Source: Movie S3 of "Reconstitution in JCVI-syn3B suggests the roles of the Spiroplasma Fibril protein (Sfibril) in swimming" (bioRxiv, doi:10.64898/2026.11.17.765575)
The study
The authors express cytoskeletal proteins of the helical, wall-less bacterium Spiroplasma eriocheiris in the minimal synthetic bacterium JCVI-syn3B (syn3), and ask what Fibril (Sfibril) does in cells. Earlier work showed that two Spiroplasma MreB proteins, SMreB4 and SMreB5, together give syn3 Spiroplasma-like motility.

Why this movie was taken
It compares cell movement in syn3 expressing SMreB4 and SMreB5 (SMreB45, upper left block) or the same pair plus Sfibril (SMreB45F, lower left block), five cells each. Cells are in buffer with 0.5% methyl cellulose. In each block, the top row is phase contrast and the bottom row is the thresholded cell thinned to a centreline (white), with a red dot, apparently the centroid, and a coloured trail; the trail's colour code is not stated, probably time. Right panel: centroid tracks from a common origin, SMreB45 blue in the left half, SMreB45F magenta in the right half; rings mark 1, 2, 5 and 10 µm, unevenly spaced. Recorded at 30 frames per second; printed clock 0.00 to 9.83 s. Scale bar 5 µm. The file has no caption.

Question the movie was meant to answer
How do the centroids of cells with and without Sfibril move over about 10 s?

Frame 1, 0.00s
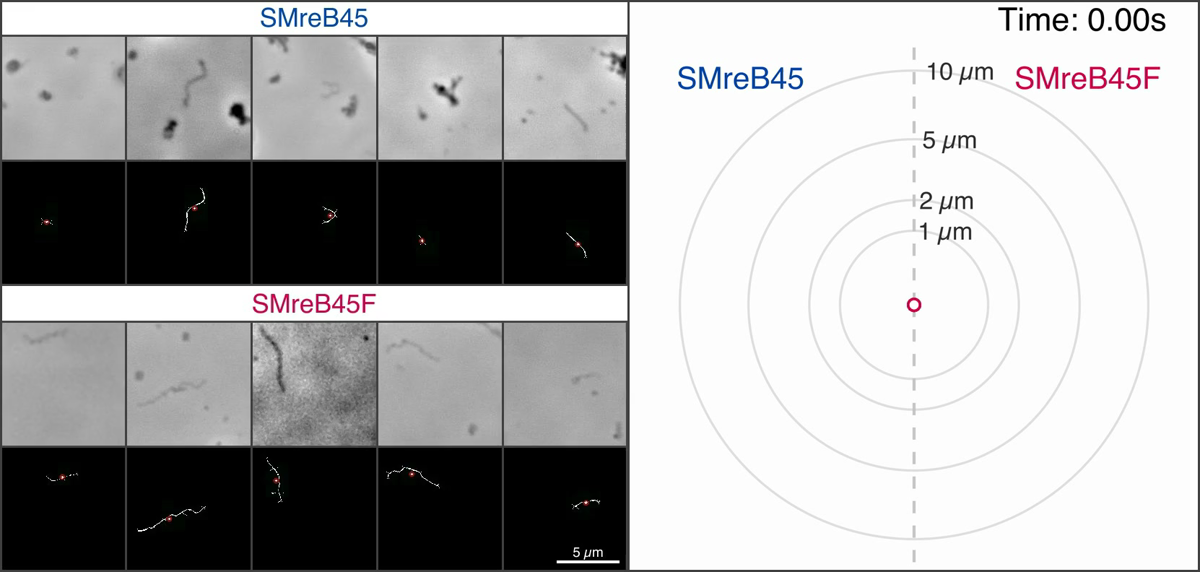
These are wall-less syn3 cells, bounded only by a membrane, so an internal cytoskeleton can bend the whole body. Syn3 alone is known to be roughly spherical and non-motile. SMreB4 and SMreB5 are bacterial actin relatives that bind and hydrolyse ATP, and their filaments probably lie along the membrane and supply the force. In Spiroplasma, MreBs and Fibril form a ribbon along the helical cell, and swimming comes from switches of helix handedness that travel down the body and push against the fluid. Fibril has no known motor activity of its own, so it may act as a scaffold that stiffens the helix or coordinates bending along it. Methyl cellulose thickens the medium, which in Spiroplasma favours swimming. The test is whether adding Sfibril changes net travel, as opposed to bending in place.

At time zero the SMreB45 cells are varied: two are compact, one is folded, one is a short rod and one is a wavy filament about 4 µm long. All five SMreB45F cells are elongated, about 2.5 to 6 µm, and several undulate, which would fit Fibril supporting extended shape, though five chosen cells cannot establish that. All centroids sit at the origin by construction, so motility cannot yet be judged.

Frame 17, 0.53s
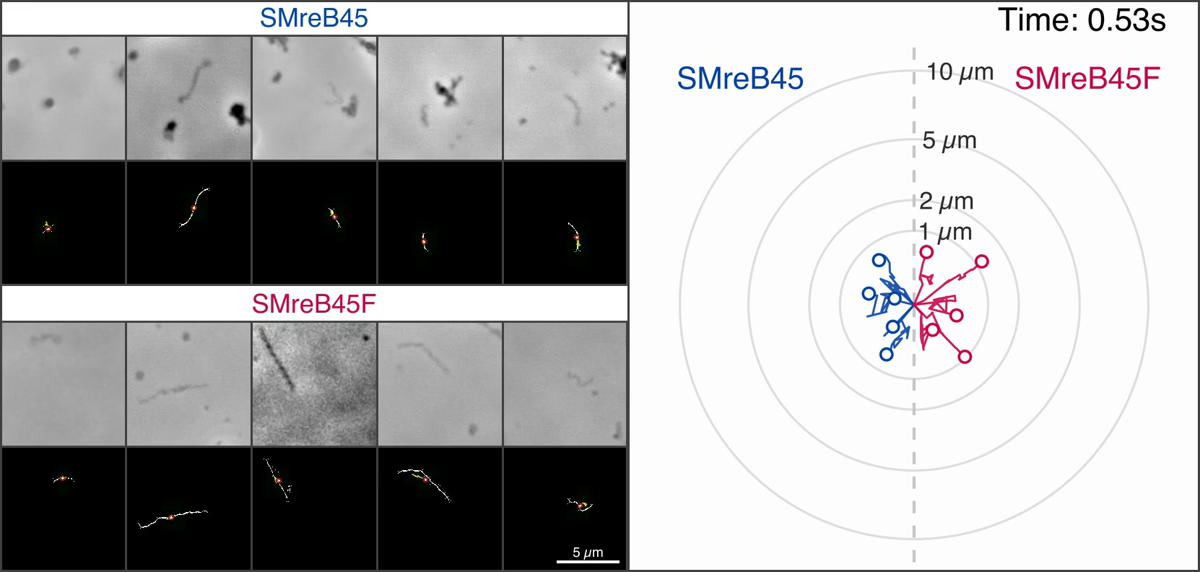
Both strains bend and reshape within tenths of a second, but mostly without yet going far. The wavy SMreB45 filament smooths into an arc and then a shallow S, the straight rod hooks over and the folded cell opens out. One SMreB45 cell that looked compact at time zero swings rhythmically between a 1.1 µm dot and a 1.7 µm zigzag of two or three bends, reaching the zigzag twice in half a second. It is probably a short helix that either compacts and extends or keeps turning end-on, so the two MreBs can shape a helix without Fibril. With Fibril, one undulating cell straightens while the shortest curls, so Fibril does not lock the body into one shape. Such bending probably comes from SMreB filaments changing curvature along the membrane, though Brownian rotation and flexing may contribute.

The clearest travel is one long SMreB45F cell that slides lengthwise about 1 µm, as propulsion along the body would produce. Most other centroids in both groups jitter within about 0.6 µm. The plot enlarges small distances and confines each strain to one half, so its track directions cannot be compared. Half a second is too short to separate the strains.

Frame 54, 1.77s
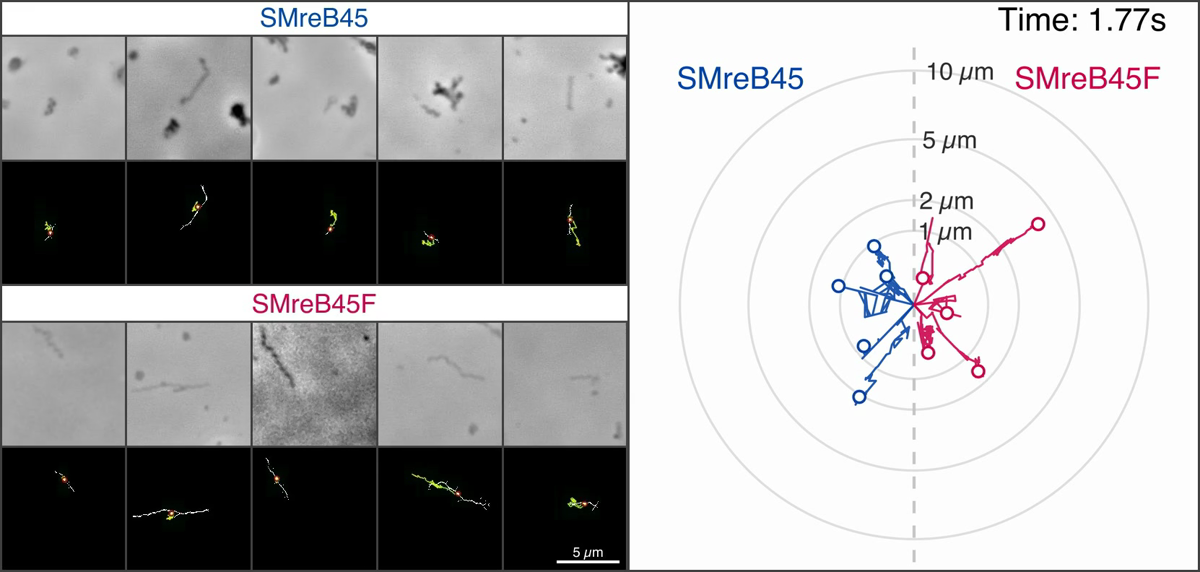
Directed swimming now separates from bending in place, but in individual cells rather than by strain. The long SMreB45F cell that was already sliding keeps going along its own axis, undulating and arching its trailing end. Its centroid goes from about 1.2 to 4 µm from the start, over 2 µm/s with brief backward slips. That persistence is hard to explain by diffusion, so bends travelling along the body are probably pushing on the fluid.

Fibril is not needed for propulsion: an SMreB45 cell straightens and advances to about 2 µm, mostly before 0.93 s, then stalls. Nor does Fibril guarantee progress. The shortest SMreB45F cell moves out 1 to 1.4 µm and returns almost to its start, perhaps by reversing its wave direction. The longest undulates with little travel, and the thick one turns from straight to wavy in place.

By their images, four of five Fibril cells sit within about 0.6 µm of their starts at this moment, so the strains still overlap. One plotted Fibril track already lies near 1.7 µm, but no imaged Fibril cell moves that way, so I do not count it.

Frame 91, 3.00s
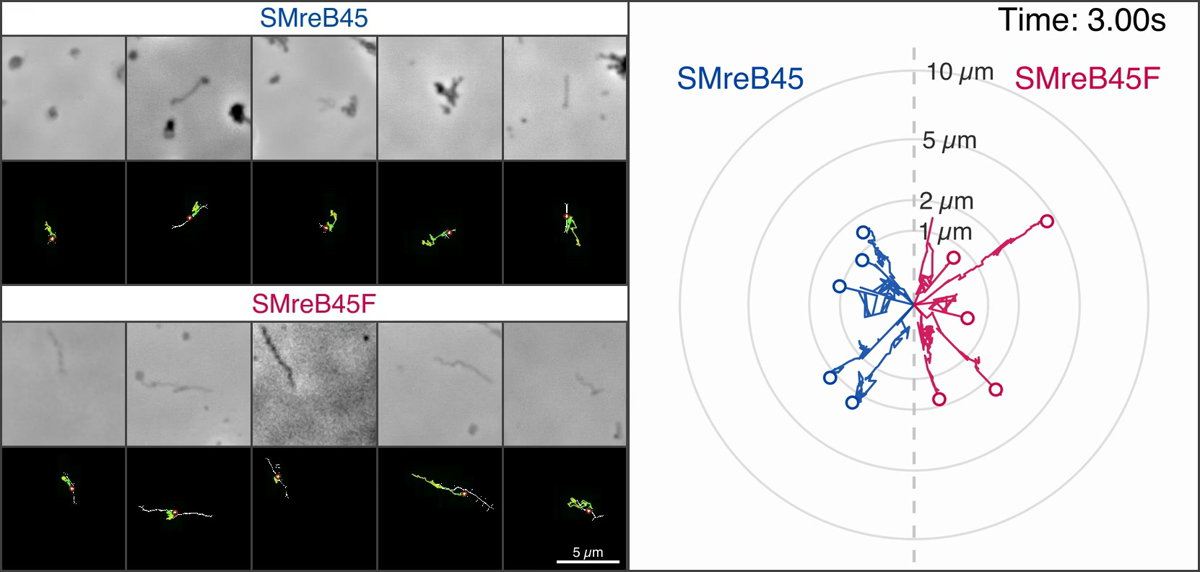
Swimming here comes in short bursts, so having filaments that can propel a cell does not keep it moving. The long SMreB45F swimmer still undulates, but its centroid only creeps from about 4 to 4.5 µm, down from over 2 µm/s to about 0.4 µm/s. Probably its bends now run less consistently in one direction. A second Fibril cell starts to swim, going from about 0.5 to 1.8 µm as it turns and slides lengthwise, mostly after 2.2 s. The longest Fibril cell folds and re-extends but stays within about 1 µm of its start. The shortest curls almost into a loop near 2.1 s and reopens into a wavy rod within a second, so Fibril tolerates tight, reversible bending.

Without Fibril, the leading cell did not simply stall: it slips back to about 1.4 µm and recovers to 2.4 µm. Another appears to leap from 0.8 to 2.3 µm, but it lies against a clump that may have been traced as part of it. Apart from the one long swimmer, the strains still overlap.

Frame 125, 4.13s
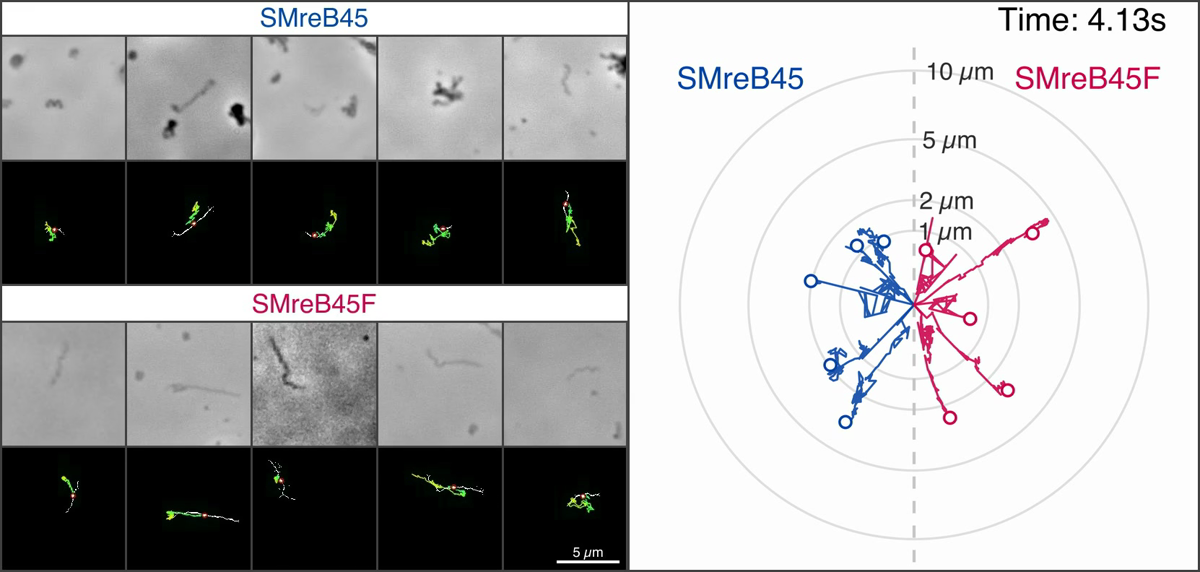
Propulsion now starts in one Fibril cell and reverses in another, so Fibril does not fix when or which way a cell travels. The longest SMreB45F cell, which had only undulated, slides lengthwise from under 1 µm to about 2.9 µm from its start between 3.0 and 3.9 s, over 2 µm/s. Both its ends advance about 2 µm, past a small dark rod that stays put, so the whole body moves. After about 3.6 s, the earlier swimmer backs along its path, its centroid falling from about 4.4 to 3.1 µm at 4.1 s as it kinks near its trailing end. Both its ends retreat about 1 µm, so this is backward sliding, with some shortening. Its bending waves have probably changed direction.

Without Fibril, one SMreB45 rod recovers from a brief slip and advances while bending, from about 2.4 to 3.4 µm. A second, thin SMreB45 cell, near a clump, moves from about 1.1 to 2.1 µm. The short zigzag SMreB45 cell keeps swinging between dot and zigzag, with little net travel.

Another Fibril cell gains about 0.8 µm, while the thick cell kinks sharply and the shortest curls and reopens in place. The strains therefore still overlap, even among their leaders.

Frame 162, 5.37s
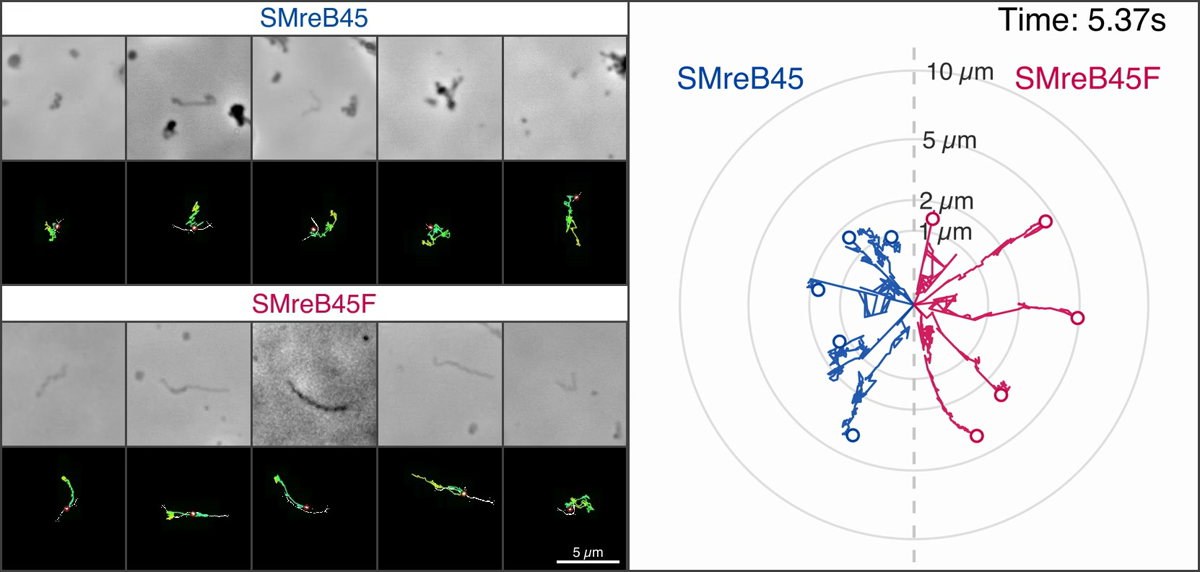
Propulsion now switches on in the thick SMreB45F cell, which until now had mostly reshaped in place. As its sharp kink opens into a smooth arc, the cell slides roughly along its own length. Its centroid goes from about 0.6 to 4.9 µm from the start, with fast phases just after 4.2 s and again after 5 s and a near pause between. The first jump partly reflects the unfolding and retracing of its outline, but in the later run both ends move, at over 4 µm/s, so the whole body is displaced. Bends that had been working against each other now probably travel in one direction.

The long Fibril swimmer recovers its lost ground within about 0.2 s and then holds near 4.4 µm, so its reversal was brief. Another Fibril cell advances steadily from 2.6 to 3.8 µm. The longest instead slides back, from about 3 to 1.7 µm from its start, so its propulsion has reversed.

Without Fibril, the leader gains only about 0.4 µm, to 3.8 µm, while the other four keep reshaping within about 2 µm. Three Fibril cells now match or pass that leader. A difference favouring Fibril may be emerging, perhaps through better-coordinated bending, but five chosen cells of unequal length cannot establish it.

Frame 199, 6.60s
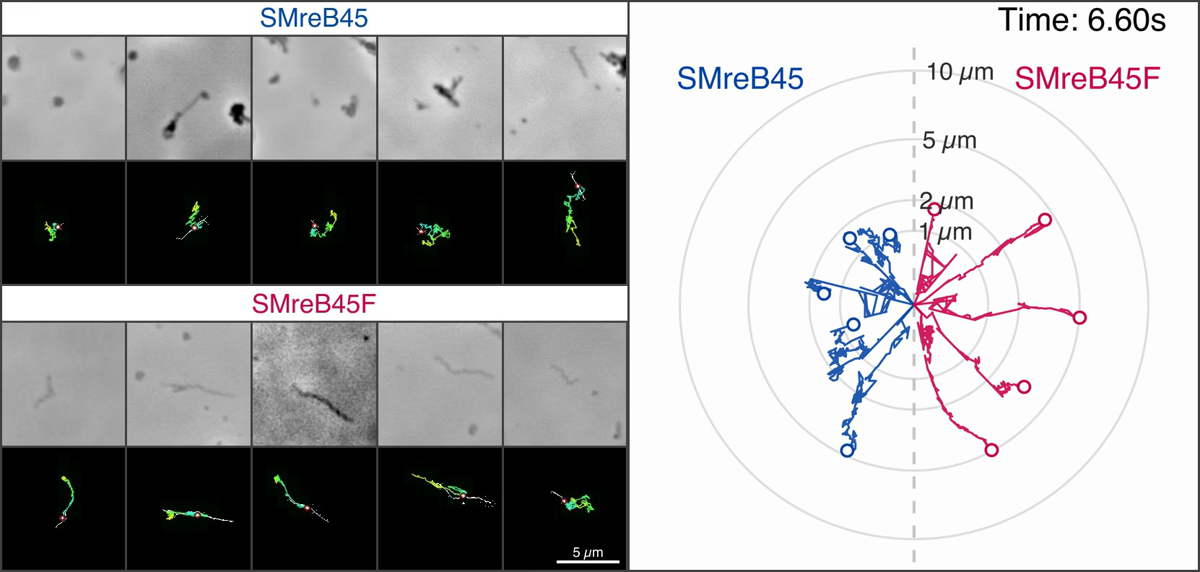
Sustained travel continues in one cell of each strain, so the MreB pair alone can still propel a cell at a speed close to that seen with Fibril. The leading SMreB45 rod goes from about 3.8 to 4.7 µm from the start, mostly before 6.0 s, then hooks and straightens into a longer rod with less progress. One SMreB45F cell advances steadily from 3.8 to about 5 µm.

The thick SMreB45F cell has stopped after its run: its arc becomes wavier, but it holds near 5 µm after a brief slip, as expected if its bends no longer travel consistently one way. The original long swimmer also stays near 4.4 µm. The longest undulates less than 2 µm from its start. The shortest Fibril cell again curls near 6.0 s and reopens.

The other SMreB45 cells bend without net gain, the zigzag one still swinging between dot and zigzag nearly four times a second. By their images, three of five Fibril cells are now beyond 3 µm against one without, so Fibril may make directed travel more frequent rather than faster, though the sample is small.

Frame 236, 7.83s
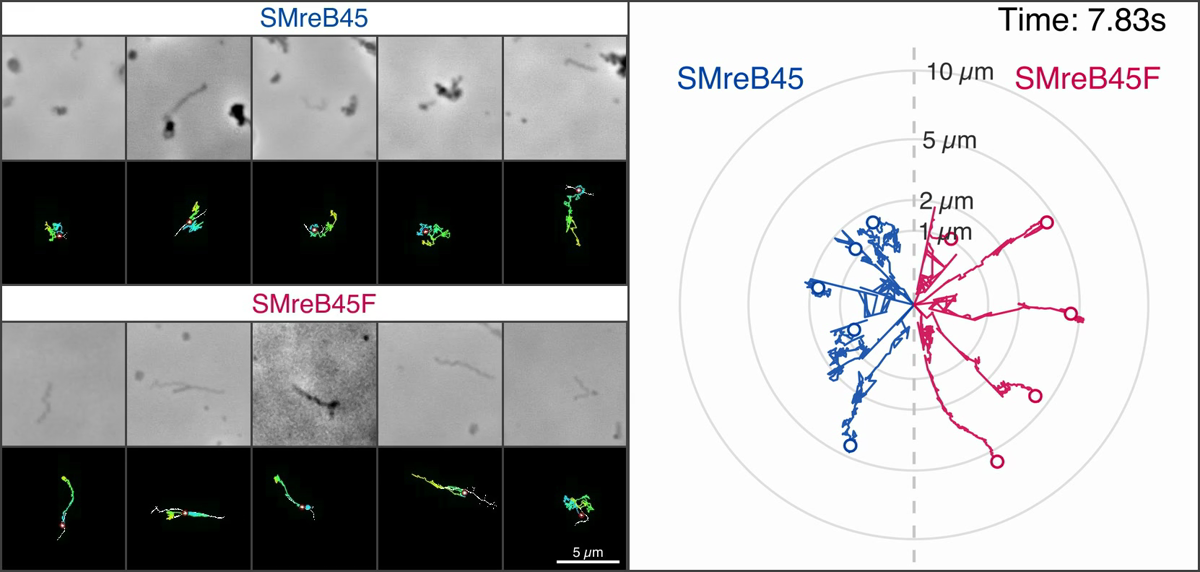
Net swimming now continues in only one SMreB45F cell, while reshaping and turning dominate elsewhere. Its centroid advances from about 5 µm to nearly 6 µm from its start by 7.4 s, then pauses. Propulsion again comes in bursts, probably because bends travel consistently in one direction only briefly.

The thick SMreB45F cell becomes wavier and folds into a tight knot toward its leading end. Its centroid falls from about 5 to 4.4 µm, mostly after 7.6 s. Its trailing end barely moves, so this loss is mainly body contraction and not backward swimming. The shortest Fibril cell bends sharply again, the long swimmer holds near 4.4 µm, and the longest undulates within about 1.5 µm of its start.

Without Fibril, the leading rod swings round and slips to about 4.3 µm; uneven bending or Brownian rotation could turn it. The other four still flex within 2 µm. By their images, three Fibril cells now exceed 4 µm against one without, but none of them keeps swimming continuously.

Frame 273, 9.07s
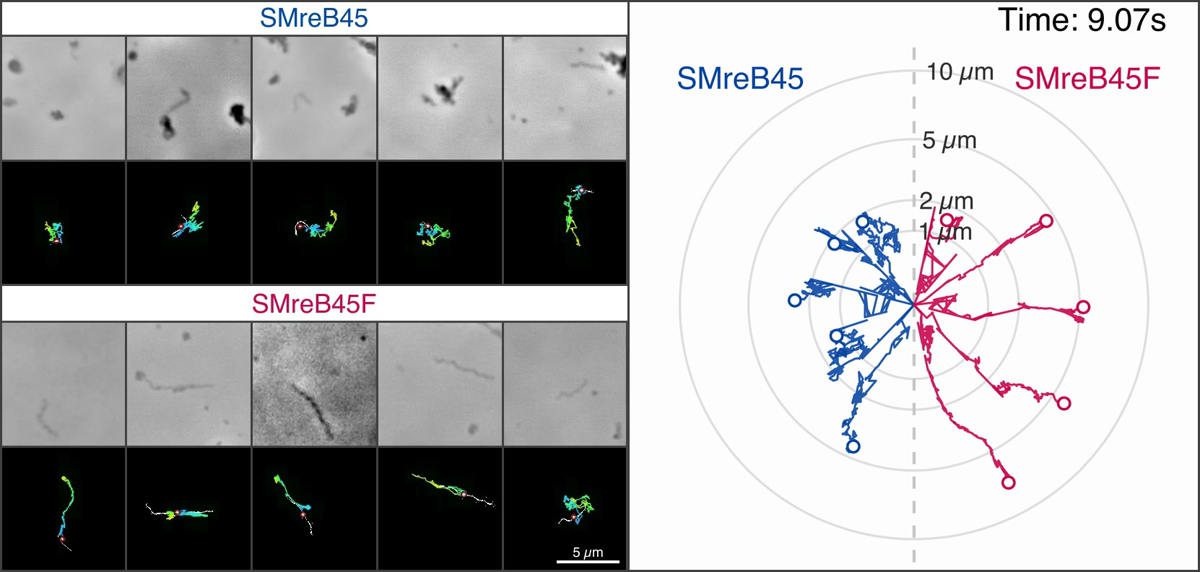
Propulsion resumes in one elongated SMreB45F cell, adding distance to what it had already gained. After its pause near 6 µm from its start, it slides lengthwise to about 7.4 µm, mostly between 8.3 and 8.9 s. That burst, near 2 µm/s, is slower than the thick cell's earlier run, so speed varies widely among Fibril cells. Its bends are probably travelling consistently in one direction again. A momentary plotted jump to 7 µm near 8.0 s has no counterpart in the cell image, so it is a tracing error.

The thick Fibril cell unfolds from its knot into a long arc, and its centroid rises from about 4.5 to 5.2 µm, while its trailing end again stays put. This supports the idea that its earlier loss was largely contraction. The long swimmer holds near 4.4 µm, and the longest cell has returned to within about 1 µm of its start.

Without Fibril, the leader stays near 4.3 µm, while a thin cell advances to about 2.6 µm and curls one end. A second cell's brief excursion to about 2.7 µm coincides with one end crossing its clump, so it may be partly a tracing artefact.

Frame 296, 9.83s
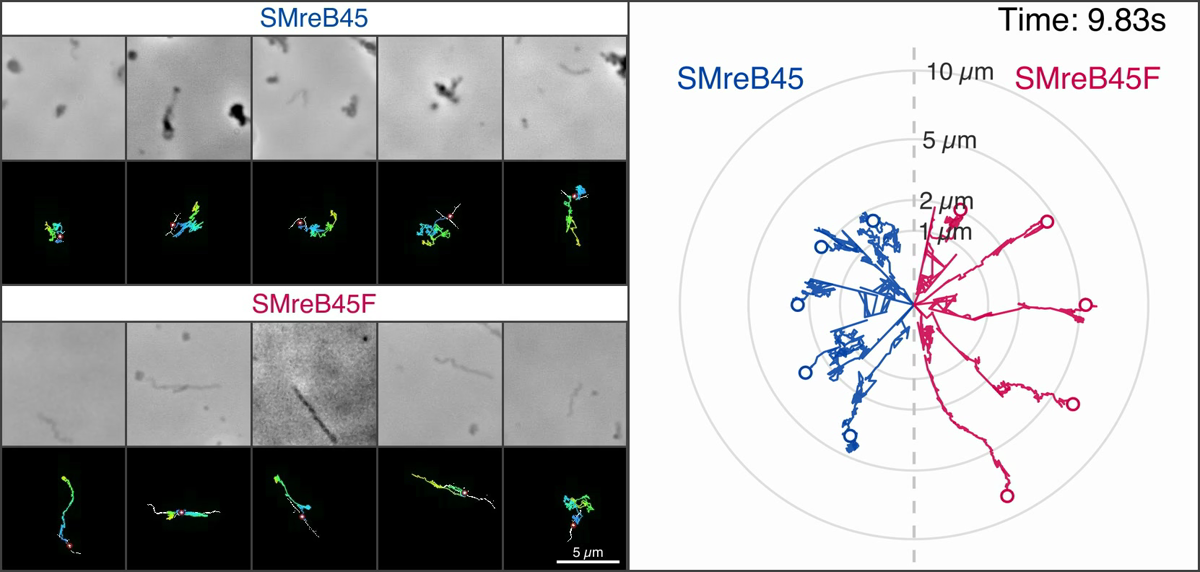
A last burst of propulsion carries one SMreB45F cell to the end of the recording. This farthest Fibril cell goes from about 7.4 to 8.3 µm from its start, mostly after 9.3 s, with its whole body still sliding and bending. The thick cell straightens while its centroid shifts to and fro near 5.4 µm, so it changes shape with little travel. The long swimmer stays near 4.5 µm. The shortest drifts out to about 2 µm, and the longest ends about 1 µm from its start.

Without Fibril, the leading rod slips from about 4.3 to 3.9 µm. One apparent jump, from 1.3 to 3.0 µm, coincides with the traced centreline becoming branched and taking the outline of the clump, so it is tracing and not travel.

By their images, three of five Fibril cells end beyond 4 µm, but no MreB-only cell clearly does. A fourth Fibril track ends near 6.5 µm, but no imaged cell travels that far without being one of those three. This fits Fibril helping MreB-driven bending become net travel, perhaps by supporting a longer body or coordinating its bends. Five chosen cells per strain cannot separate these explanations or establish a strain difference.

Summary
Syn3 has no wall, so MreB filaments, probably lying along the membrane, can bend the whole body. When bends travel consistently along the body they probably push on the fluid and the cell swims lengthwise; otherwise it reshapes in place. The movie shows bending and travel, but neither the filaments nor clear waves.

Both strains bend within 0.5 s. By 1.77 s one long SMreB45F cell has swum about 4 µm. It then pauses, backs up after 3.6 s, recovers and stays near 4.4 µm. The thick SMreB45F cell unfolds and slides between about 4.2 and 5.4 s, then mostly reshapes. A third travels from about 2 s onward, with late bursts after 8.3 s and 9.3 s. The longest slides out about 2 µm after 3.0 s and then returns. The shortest repeatedly curls and reopens.

Without Fibril, one rod advances to about 4.7 µm by 6.6 s, then turns and slips to about 4 µm. The others mostly flex within 2–3 µm. The MreB pair can therefore propel a cell, while Fibril cells more often show sustained travel.

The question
The movie answers partly. At 9.83 s three of five imaged SMreB45F cells are about 4.5, 5.4 and 7.4–8.3 µm from their starts, and the other two are about 1 and 2 µm away. SMreB45 cells end about 1.3–4 µm out, once a jump caused by a clump is set aside. The groups overlap through 4.1 s and begin to separate near 5.4 s, still with one MreB-only cell among the leaders.

The plot needs one caution. Nine of its ten tracks follow an imaged cell closely. The tenth, a Fibril track reaching about 6.5 µm, matches none, while the longest Fibril cell, which ends about 1 µm from its start, has no track. Two Fibril centrelines are drawn about a third smaller than their phase images, but those images support the plotted distances. An earlier study of this MreB pair found only subtle differences with Fibril (PMC9710875), and *Mycoplasma* cells given five MreBs and Fibril kinked without net swimming (PMC9663586). Greater travel with Fibril is suggested here, not established.

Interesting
1. Swimming is intermittent: bursts, pauses and reversals occur with and without Fibril. Bend direction may switch, with no stable front end. I am confident of the intermittency, less of the cause. Curvature kymographs from faster recordings of many cells, including MreB ATPase mutants, would test it.

2. One short SMreB45 cell cycles between a dot and a zigzag of two or three bends nearly four times a second throughout, yet ends under 2 µm from its start. The rhythm is clear, and no other cell tested shows it. It may be a helix compacting and re-extending, or one turning end-on. If it retraces the same shapes, little net thrust is expected in so viscous a medium. Three-dimensional imaging would separate these.

3. Fibril cells still fold tightly and reopen, as the shortest does near 2 s and 6 s and the thick one near 8 s. Fibril may be flexible, able to slide against the membrane, or sparse in those cells. The folding is clear; the reason is a guess. Cryo-electron tomography and bending measurements in cells with Fibril but no MreB could distinguish these.

4. Body length may explain part of the Fibril effect, since longer bodies turn less by Brownian rotation and hold more bends. Yet the longest Fibril cell swims out and returns, so length alone seems insufficient. My confidence is low. Comparing length-matched cells over a range of Fibril expression would separate length from coordination.

